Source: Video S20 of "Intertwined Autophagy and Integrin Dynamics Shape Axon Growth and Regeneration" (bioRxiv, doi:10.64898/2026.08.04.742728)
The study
The authors culture explants of adult mouse dorsal root ganglia (sensory neurons) on laminin for three days and film vesicles in the distal axons, in intact and cut axons and after drugs that act on autophagy or integrins.

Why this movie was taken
It belongs to a live-imaging check of three drugs used to manipulate autophagy. Here explants were treated with rapamycin, an mTORC1 inhibitor (100 nM, 3 h before imaging according to the methods); other movies show control and the other drugs. The mice carry a tandem RFP-EGFP-LC3B reporter. Autophagosomes carry both colours and look yellow; in acidic autolysosomes EGFP is quenched, so they look red only. Single panel, green and red merged, spinning disk confocal, 63x objective, 1 frame per second for 2 min; the printed clock runs from 0 to 119 s. The scale bar has no printed value; the related figure uses 10 µm.

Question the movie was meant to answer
In distal axons under rapamycin, how many LC3 vesicles are there, which are yellow and which red only, and how do they move?

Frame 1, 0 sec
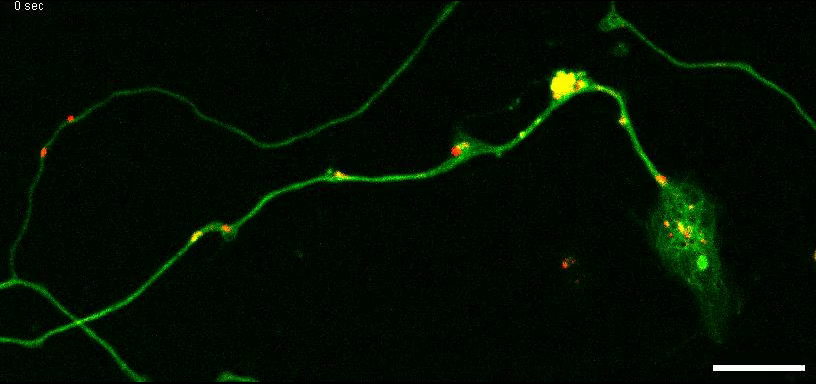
These are distal axons of adult sensory neurons, where autophagosomes assemble and recycle membrane and protein far from the cell body. In other neurons, autophagosomes form largely near the axon tip, then dynein carries them along microtubules toward the soma as they fuse with late endosomes and lysosomes and acidify. The tandem LC3B reporter reads that maturation: vesicles keep both fluorophores until acid quenches EGFP. Rapamycin relieves mTORC1's brake on autophagy initiation, and the movie asks how many LC3 vesicles this leaves, how mature they are and how they travel.

After about 3 h of drug, the axons already hold vesicles at mixed stages. The main axon ends in a broad expansion, probably a growth cone, whose centre clusters dual-labelled and RFP-dominant puncta, so some have probably already acidified this far out. Its one round EGFP-only body fits neither class and may be an aggregate. Further puncta of both kinds dot the shaft, several at small swellings, while a thinner axon carries two RFP-dominant ones. The saturated dual-labelled mass in a varicosity is probably many packed vesicles or an aggregate, and cannot be counted. Diffuse EGFP along the shafts is mostly unlipidated, cytosolic LC3. Motion, and any rapamycin effect, cannot be judged from this frame alone.

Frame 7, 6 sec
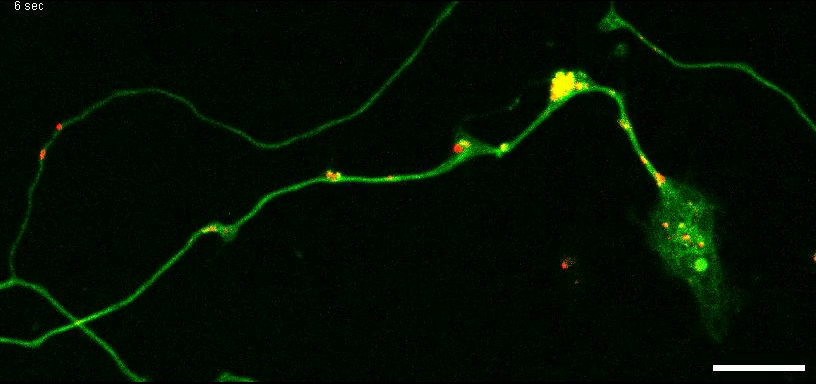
The axons run two-way LC3 vesicle traffic, as expected if kinesin and dynein both act on these organelles, and only some are moving. If the main axon ends in a growth cone, outward transport is prominent. One RFP-dominant vesicle left the most cellward swelling and apparently reached the next, in mid-shaft, by 6 s, about 2 µm/s if the bar is 10 µm, within fast kinesin range. Another left that mid-shaft swelling toward the cone, then slowed. Acidified vesicles are therefore not simply sent home, though brief runs may not predict net direction.

Inward traffic coexists. A punctum from the cone moved into its neck while another appeared in the shaft just beyond. Two dual-labelled vesicles came together and travelled inward as one spot toward the next swelling, so they may have docked, fused or merely overlapped. In the thin axon, one RFP-dominant vesicle paused, then moved toward its nearly stationary neighbour.

The packed varicosity mass stayed put. Without a control, none of this can be assigned to rapamycin.

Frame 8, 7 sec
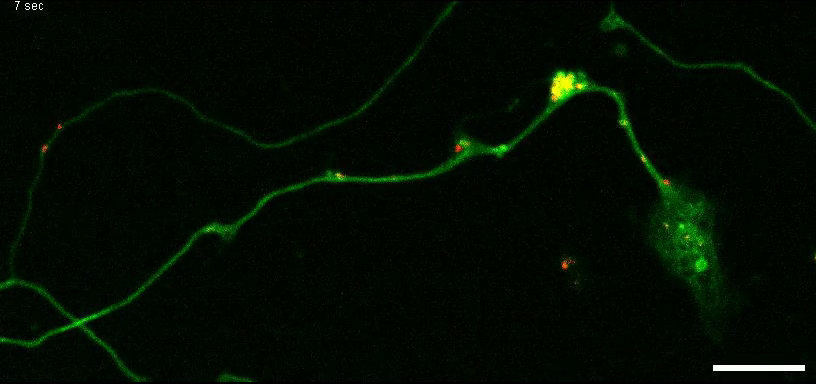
The LC3 vesicles mostly hold position over this single second, so the clearest transport is in the thin axon. There the trailing RFP-dominant vesicle, which had been approaching, does not advance; instead its neighbour steps back about 0.7 µm toward it (if the bar is 10 µm). The gap therefore narrows through the neighbour's reversal. A back-step of this kind fits an organelle carrying opposing motors, or one loosely tethered and slipping, and shows that the neighbour is not firmly anchored.

At the neck of the probable growth cone, an RFP-rich punctum persists, but its dual-labelled companion fades with the rest of the frame, so a small apparent shift toward the cone cannot be read as movement. The puncta just proximal to it remain in place, and the packed varicosity mass has not dispersed.

EGFP and RFP both dim across the axon, RFP proportionally more, so some puncta appear greener. This is not maturation, since acid would quench EGFP instead; a slight focus change is likelier, making vesicle-stage counts unreliable in this frame.

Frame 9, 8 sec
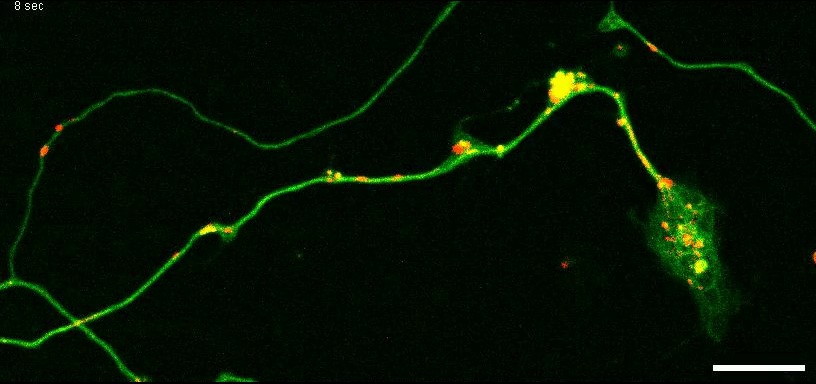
The LC3 vesicle population probably did not change in this second; more of it has come back into view. RFP returns together in the growth-cone centre, shaft swellings, thin axon and a neighbouring axon, too widely and quickly for new autophagosome formation or transport. An off-axon RFP speck dims meanwhile, which favours a focus shift over a general RFP gain and supports the earlier reading.

The distal axon is therefore richer in LC3 organelles than the last frame suggested, with a crowded mix of dual-labelled and RFP-dominant vesicles in the cone centre and more along the shaft. The round body there now carries RFP as well, so my earlier EGFP-only description was probably wrong; it may be a large non-acidic LC3 structure or an aggregate.

The RFP-rich punctum at the cone neck holds position, as do the packed varicosity mass and, nearly, the thin-axon pair, whose approach has paused. Newly visible shaft puncta cannot be given a direction from this step.

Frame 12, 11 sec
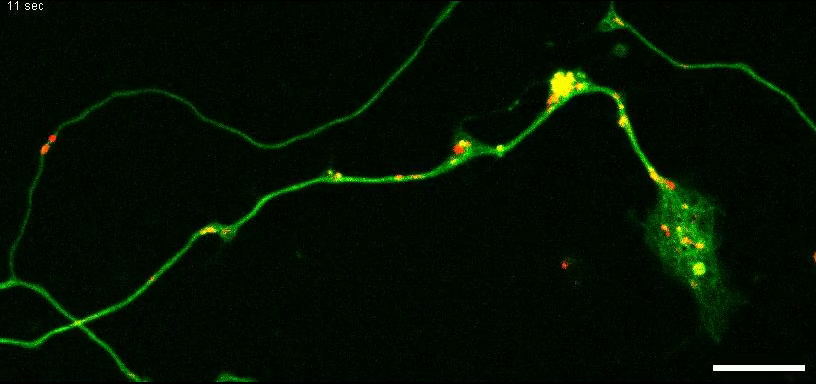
Vesicle traffic is clearest in the shafts, and it runs both ways at motor-driven speeds. On the main axon, the track is best explained by an RFP-rich vesicle running toward the probable growth cone, catching a stationary one and passing it, at about 2 µm/s (if the bar is 10 µm). Nearer the cell body, another moves steadily away from the cone at about 1.2 µm/s, as dynein would carry it. On the axon near the top edge, one spot resolves into two that travel in opposite directions, so they were probably overlapping or briefly docked organelles with opposing motors.

The thin-axon vesicle resumes its approach at about 0.5 µm/s and now nearly touches its neighbour; fusion is not shown. At the cone neck, the cluster resolves into a dual-labelled part on the shaft side and an RFP-dominant part on the cone side, through separation or a shaft vesicle arriving.

The packed varicosity mass stays put. Cone puncta again lose RFP without a matching EGFP loss, so their apparent maturity remains unreliable.

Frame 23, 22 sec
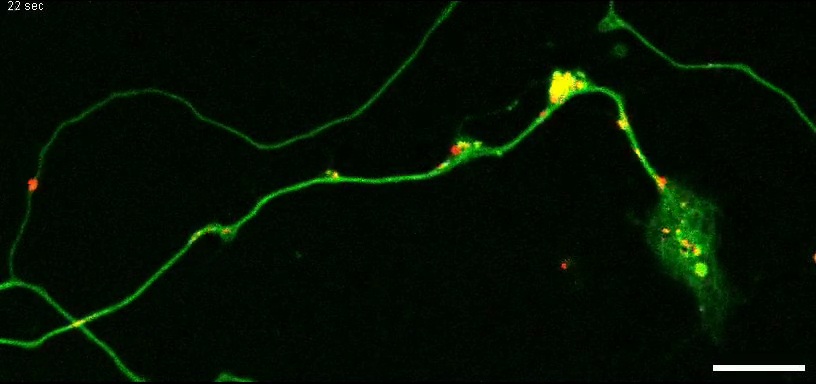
The distal axons now show LC3 organelles pairing up and starting and stopping transport. In the thin axon, the trailing RFP-dominant vesicle catches its neighbour by about 16 s, and the pair travels on together toward the axon junction at roughly 0.4 µm/s (if the bar is 10 µm). The neighbour had already begun moving, so permanent tethering no longer explains its earlier rest. The body is compact by 22 s, but docking, overlap and fusion remain indistinguishable.

On the main axon, the cell-bodyward RFP-rich vesicle slows near the axon crossing, then can no longer be separated there. Dual-labelled signal stretches from the cone neck into the shaft, leaving the RFP-dominant part behind, and another dual-labelled punctum retreats into the proximal swelling. Dynein probably drives these runs. Outward traffic persists: the fast RFP-rich runner probably passed that swelling and paused beside the packed mass, while the vesicle it overtook later left its resting place, probably toward the swelling. Vesicles of both classes thus move inward, so direction does not simply follow acidification.

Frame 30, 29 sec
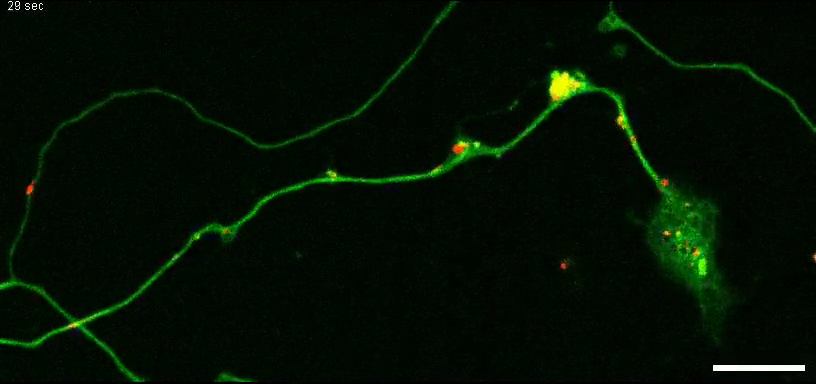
The LC3 vesicles now mostly make short inward runs, then stall, so transport is intermittent. The dual-labelled punctum left in the distal shaft creeps away from the cone and nearly reaches the next punctum by 28 s. An RFP-rich vesicle also leaves the cellward edge of the packed mass and creeps about 3 µm toward the cell body by 29 s (if the bar is 10 µm); either the runner that paused there turned back or the mass released a neighbour. Near the most cellward swelling, another vesicle leaves the group there and covers about 3 µm cellward before slowing. Dynein probably drives all three.

Outward movement persists: an RFP-dominant vesicle passes the bend beyond the packed mass at 25-26 s, and an RFP-rich one lies nearer the cone at 29 s, though their identity is uncertain.

The thin-axon pair hardly advances, stretching and then shortening again. This suggests two docked or overlapping organelles rather than complete fusion, though a single organelle could deform.

In the cone, the round LC3 body lengthens by 26-27 s and stays so, favouring a deformable compartment or two separating bodies over a rigid aggregate. The packed mass and the RFP-dominant vesicle at the cone neck hold position.

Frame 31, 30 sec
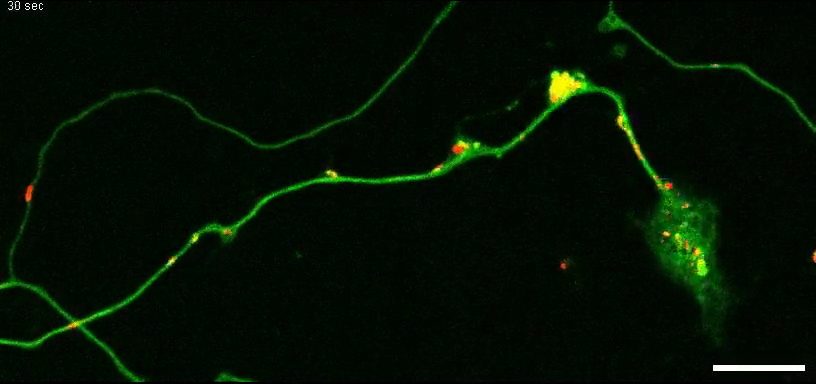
Outward LC3 traffic continues in the distal shaft. The RFP-rich vesicle between the packed mass and the cone is best read as having run about 1.5 µm toward the cone in this second (if the bar is 10 µm), probably on kinesin. It now lies as a streak along the axon, so fast movement during the exposure or a second vesicle beside it could contribute.

More LC3 signal appears at the shaft side of the cone neck, next to the still-stationary RFP-dominant vesicle. It could have arrived from either side, and a focus change is also possible, because RFP strengthens together across cone puncta and on a neighbouring axon. The spot cellward of the packed mass also brightens, but it lies on the path of the vesicle that has been creeping inward from the mass edge, so it is that vesicle continuing rather than a new arrival.

The thin-axon pair creeps toward the junction and lengthens again, so its stall was brief. Near the most cellward swelling, the dual-labelled vesicle that left earlier advances about 0.5-1 µm farther cellward.

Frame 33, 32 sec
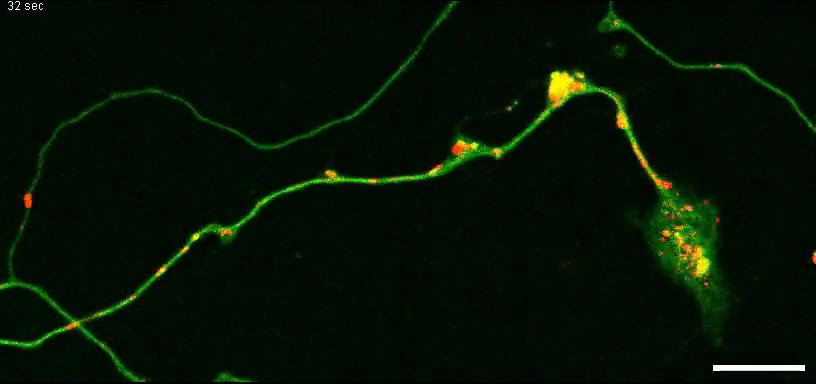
Inward transport now dominates the clearest tracks. The RFP-rich vesicle that had crept from the edge of the packed mass speeds up and runs about 3 µm toward the cell body in two seconds (if the bar is 10 µm), reaching the edge of the next swelling, probably on dynein. One cargo can thus switch from creeping to fast transport within seconds. Another vesicle appears in the mid-shaft at 31 s and advances about 1.5 µm cellward by 32 s, though its origin is unclear. The dual-labelled vesicle farther back continues at about 0.8 µm/s, so both classes still travel inward.

Near the cone, the outward RFP-rich streak extends about 1.5 µm toward the neck, then stalls with signal trailing behind it, so it probably contains more than one organelle. The thin-axon pair creeps on at about 0.4 µm/s, still two-lobed.

RFP again strengthens throughout the cone, and its round body looks less EGFP-dominant, while the off-axon speck vanishes. This favours refocusing over new autophagosomes or a change in acidity.

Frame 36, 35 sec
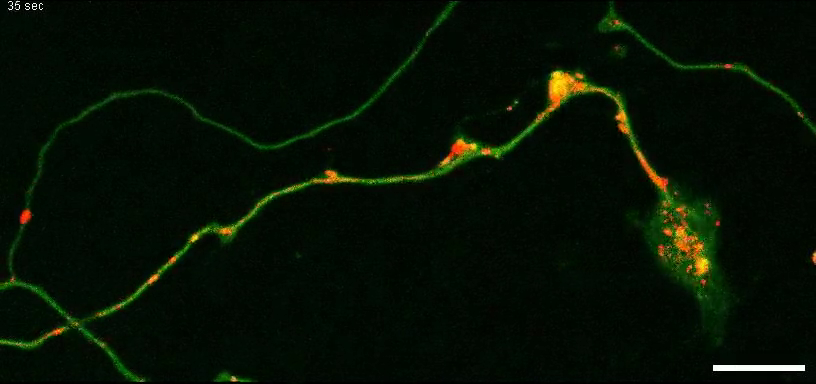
The main axon now carries LC3 vesicles both ways, with steady inward transport in the proximal shaft, probably on dynein. The RFP-rich vesicle at the axon crossing emerges cellward along the main axon, so its merging with the crossing was probably only overlap. Several puncta behind it also shift 1-2 µm inward in 3 s (if the bar is 10 µm). The mid-shaft vesicle keeps a steady 1.5 µm/s or so and reaches the next swelling. The thin-axon pair speeds up, then slows, remaining together.

Nearer the cone, the outward RFP-rich group closes up against the stationary neck vesicle, leaving a near-continuous chain. This suggests queuing at the cone entrance, since no vesicle visibly enters. The punctum just past the bend resolves into two, so it probably held separate organelles rather than one.

The cone puncta, round body and packed mass all turn more RFP-rich at once: RFP more than doubles in the cone since 30 s while EGFP drops by about a third in the mass. EGFP loss alone could mean acidification, but a simultaneous change in so many organelles, with RFP rising, points to a focus or channel shift, so vesicle classes cannot be compared before and after it.

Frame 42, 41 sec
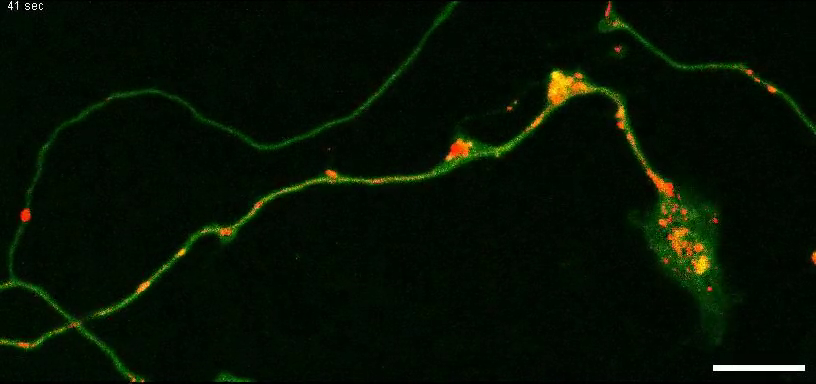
Proximal to the cone, LC3 vesicles travel mainly toward the cell body, but at very different speeds, so each organelle's motors seem to be engaged independently. The mid-shaft vesicle passes straight through its swelling without pausing and covers about 7 µm beyond it in 5 s (if the bar is 10 µm), while another vesicle stays parked in that swelling. Swellings are therefore not obligatory stops. The vesicle beyond the crossing keeps up about 0.7 µm/s, while a dual-labelled one farther out creeps at about 0.35 µm/s.

At the cone neck, the RFP-rich chain shortens from its shaft end and its front bulges about 0.5 µm inward. This supports queuing, though no vesicle clearly enters the cone. Another punctum separates from the pair past the bend and heads toward the queue.

On the neighbouring axon, two vesicles run one way at roughly 1.5 µm/s toward one that came the other way and then paused. The thin-axon pair stalls again and rounds up. The packed mass stays put.

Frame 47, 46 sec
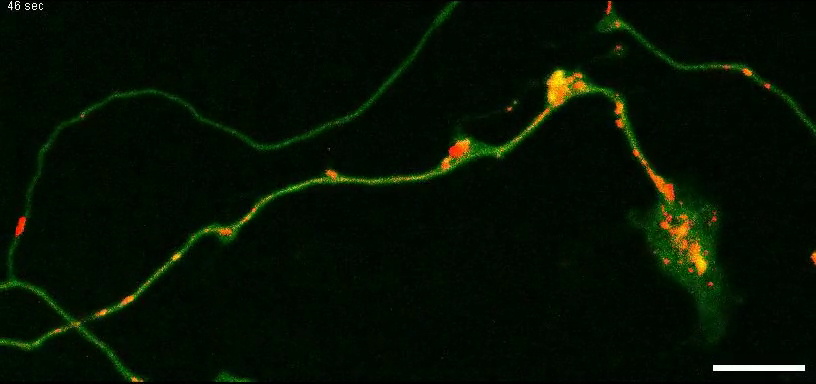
Inward transport continues in the proximal shaft, and the elongated dual-labelled spot short of the axon crossing proves to be at least two organelles. They separate within a second and both head cellward, the leader covering about 5 µm by 46 s and the follower about 2 µm (if the bar is 10 µm), so each probably has its own dynein engagement. The vesicle beyond the crossing leaves the field cellward at about 0.8 µm/s, while the dual-labelled one farther out still creeps.

Outward movement feeds the cone-neck queue. The RFP-rich signal leaving the bend resolves into two vesicles, which advance 1-2 µm and stall by 44 s just behind the queue. At 42 s the queue forks and a strand reaches into the cone, then retracts or detaches; this is the best sign so far of a vesicle entering, though overlap with cone puncta is possible. Within the cone, puncta line up with the round body, suggesting local rearrangement.

The thin-axon pair creeps about 1.3 µm and stretches again, still against complete fusion.

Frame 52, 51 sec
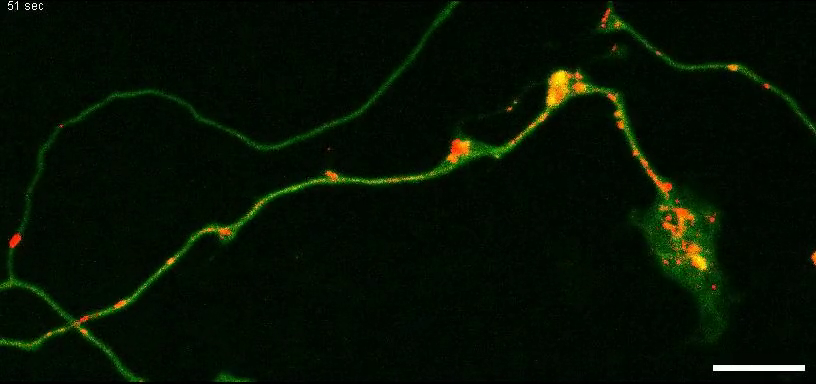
Vesicles now leave the cone-neck queue and probably enter the cone, completing the outward journeys that had stalled there. The queue's front splits at 47 s: the RFP-dominant round vesicle stays, while RFP-rich signal spreads about 2.5 µm inside by 48 s (if the bar is 10 µm). It then merges with the cone puncta, which draw into an arch by 51 s. This strengthens the tentative entry at 42 s, though rearranging cone vesicles could contribute.

Elsewhere, motors engage and release organelles independently. Past the bend, one vesicle separates from the clustered puncta and moves about 1 µm cellward, while a punctum that had edged out of the proximal swelling rejoins it. On the crossing axon, a vesicle runs toward the intersection at roughly 2 µm/s, then stops just short at 50 s.

The thin-axon pair advances about 1.6 µm and becomes compact, but earlier compaction reversed, so fusion remains unproven. The packed mass stays put.

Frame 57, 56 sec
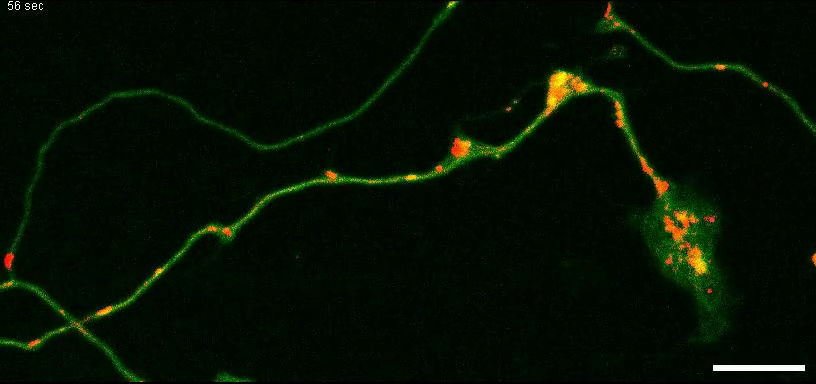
An LC3 vesicle in the proximal shaft now turns round, so one organelle can switch between opposing motors. The RFP-dominant vesicle that had reached the crossing on an inward run, probably the leader of the pair that split earlier, reverses there at 51 s and runs back toward the cone at about 1 µm/s (if the bar is 10 µm), meeting its slower inward follower at 54 s. From then they appear as one elongated body drifting cellward at about 0.35 µm/s; docking with dynein dominant fits, but overlap is possible. Farther cellward, as one vesicle leaves the field, an RFP-rich one appears at its edge and runs outward at 1-2 µm/s. It is probably a new arrival, though a reversal is not excluded.

The proximal swelling sheds an LC3 cluster that resolves into a lagging RFP-rich part and a dual-labelled part running cellward at about 1 µm/s, so swellings release as well as hold organelles. The thin-axon pair rests until 53 s, then accelerates to about 1.3 µm/s toward the junction, still together.

The neck queue compacts without clear entry, while the cone's arch of puncta breaks up. The packed mass stays put.

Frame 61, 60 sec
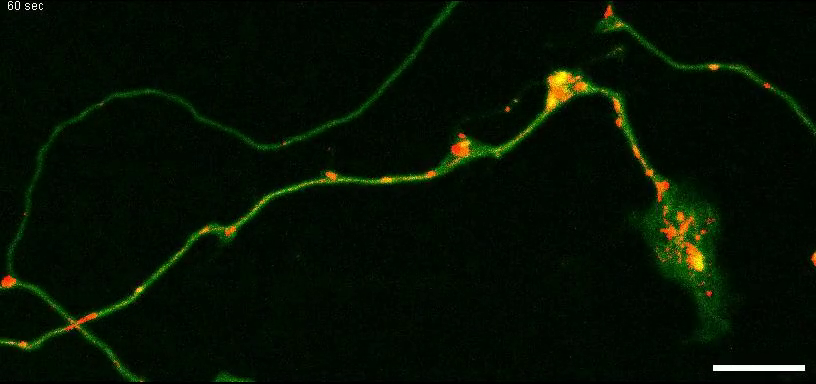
The axon junction now acts as a meeting point for LC3 vesicles. The RFP-dominant pair slows from about 0.8 to 0.2 µm/s (if the bar is 10 µm) as it reaches the junction, then widens along the joined axon. This suggests the thin axon is a continuous branch, though a small vesicle arriving at about 1 µm/s from the crossing side contributes to the new shape.

At the crossing, the body formed by the head-on meeting separates into an RFP-rich leading part and a dual-labelled trailing part, both moving cellward. This argues against fusion: the RFP-rich vesicle that had turned back toward the cone has probably reversed a second time, so its direction is not set for long. Another outward RFP-rich vesicle probably runs into them by 60 s, making the long streak, while a further one enters behind it. The dual-labelled vesicle farther out continues inward at about 0.75 µm/s.

The cone-neck queue drops an RFP-rich vesicle about 1.5 µm back cellward, so queuing does not commit vesicles to entry. Its front strand briefly reaches the cone puncta at 57 s but shortens again.

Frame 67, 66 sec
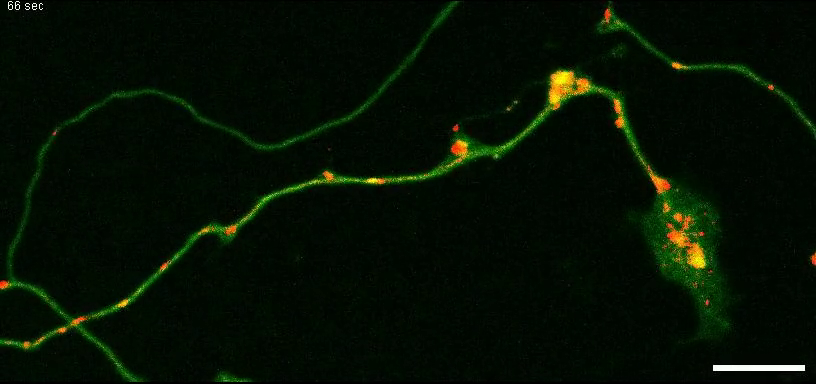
The cone-neck queue now releases LC3 vesicles in both directions. Its front strand reaches inside at 61 s, and by 63 s an RFP-rich punctum has separated and stays within the cone to 66 s, strengthening the case for entry. The vesicle that dropped back instead travels about 3.5 µm cellward (if the bar is 10 µm) and joins the puncta past the bend, while another apparently returns to the queue's rear. Reaching the neck thus does not fix a vesicle's direction.

Farther back, the RFP-rich vesicle trailing the proximal-swelling cluster runs inward at about 0.9 µm/s and catches its slowing dual-labelled partner; they still look distinct, so fusion is not shown.

At the crossing, the long streak resolves into separate puncta, showing several organelles rather than one fused body. An RFP-dominant one probably runs outward past the dual-labelled vesicle, at about 3 µm/s. The thin-axon pair slips partly out of view at the junction, and another RFP-dominant vesicle follows along that axon.

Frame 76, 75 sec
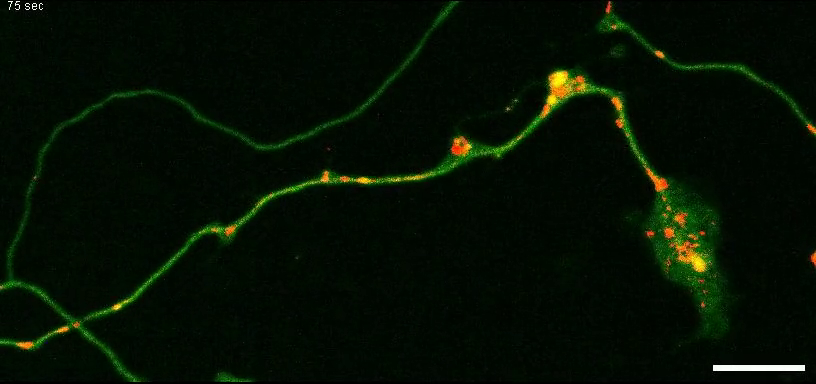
LC3 vesicles are still running long distances outward while others stop for seconds. An RFP-dominant vesicle, probably the one that ran outward past the dual-labelled vesicle near the crossing, passes the small swelling at the bend and continues toward the cone at about 2-3 µm/s (if the bar is 10 µm), fitting kinesin. By 74-75 s it stalls beside the dual-labelled vesicle and its RFP-rich partner, which went about 2 µm cellward and then stopped. Acidification again does not impose inward travel.

The cone's central cluster loosens into separate RFP-rich puncta, one reaching the cone margin by 68 s. This suggests local redistribution of existing vesicles; the neck queue shows no clear new entry.

An RFP-dominant punctum on the proximal swelling's fine side process draws into the swelling. The packed mass shows distinct parts and extends an RFP-rich strand cellward, favouring packed vesicles over one aggregate. The thin-axon pair largely leaves view, with its follower advancing at about 0.6 µm/s.

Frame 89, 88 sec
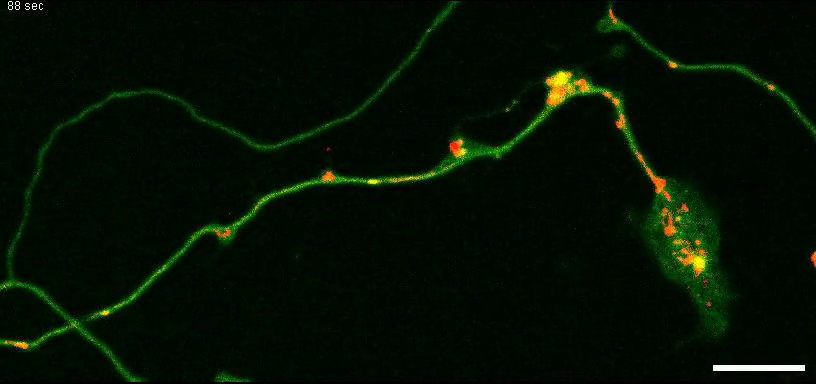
Outward transport, probably by kinesin, now spans the main axon. The paused dual-labelled vesicle itself steps about 2 µm toward the cone by 76 s (if the bar is 10 µm), leaving the RFP-dominant runner behind, so they had not fused; it rests, then drifts back cellward from about 86 s. RFP-rich vesicles leave the stretch beyond it and the proximal swelling, then head for the cone. One covers the step from 82 to 84 s at about 2 µm/s. By 86 s it is gone and a streak lies beyond the packed mass, so it probably passed by, although the mass could have released another. The mass itself draws in its cellward strand.

The puncta past the bend shed vesicles at about 0.7 µm/s, which refill the neck queue from behind. At 88 s the queue's long-stationary RFP-dominant vesicle is no longer distinct and a strand reaches inside, possibly its entry, while cone puncta regroup into a chain.

Near the crossing, an RFP-rich vesicle catches the one ahead and they drift cellward together; the dual-labelled vesicle behind reverses briefly yet nets about 1.5 µm inward, as opposing motors would produce. Fusion remains unproven.

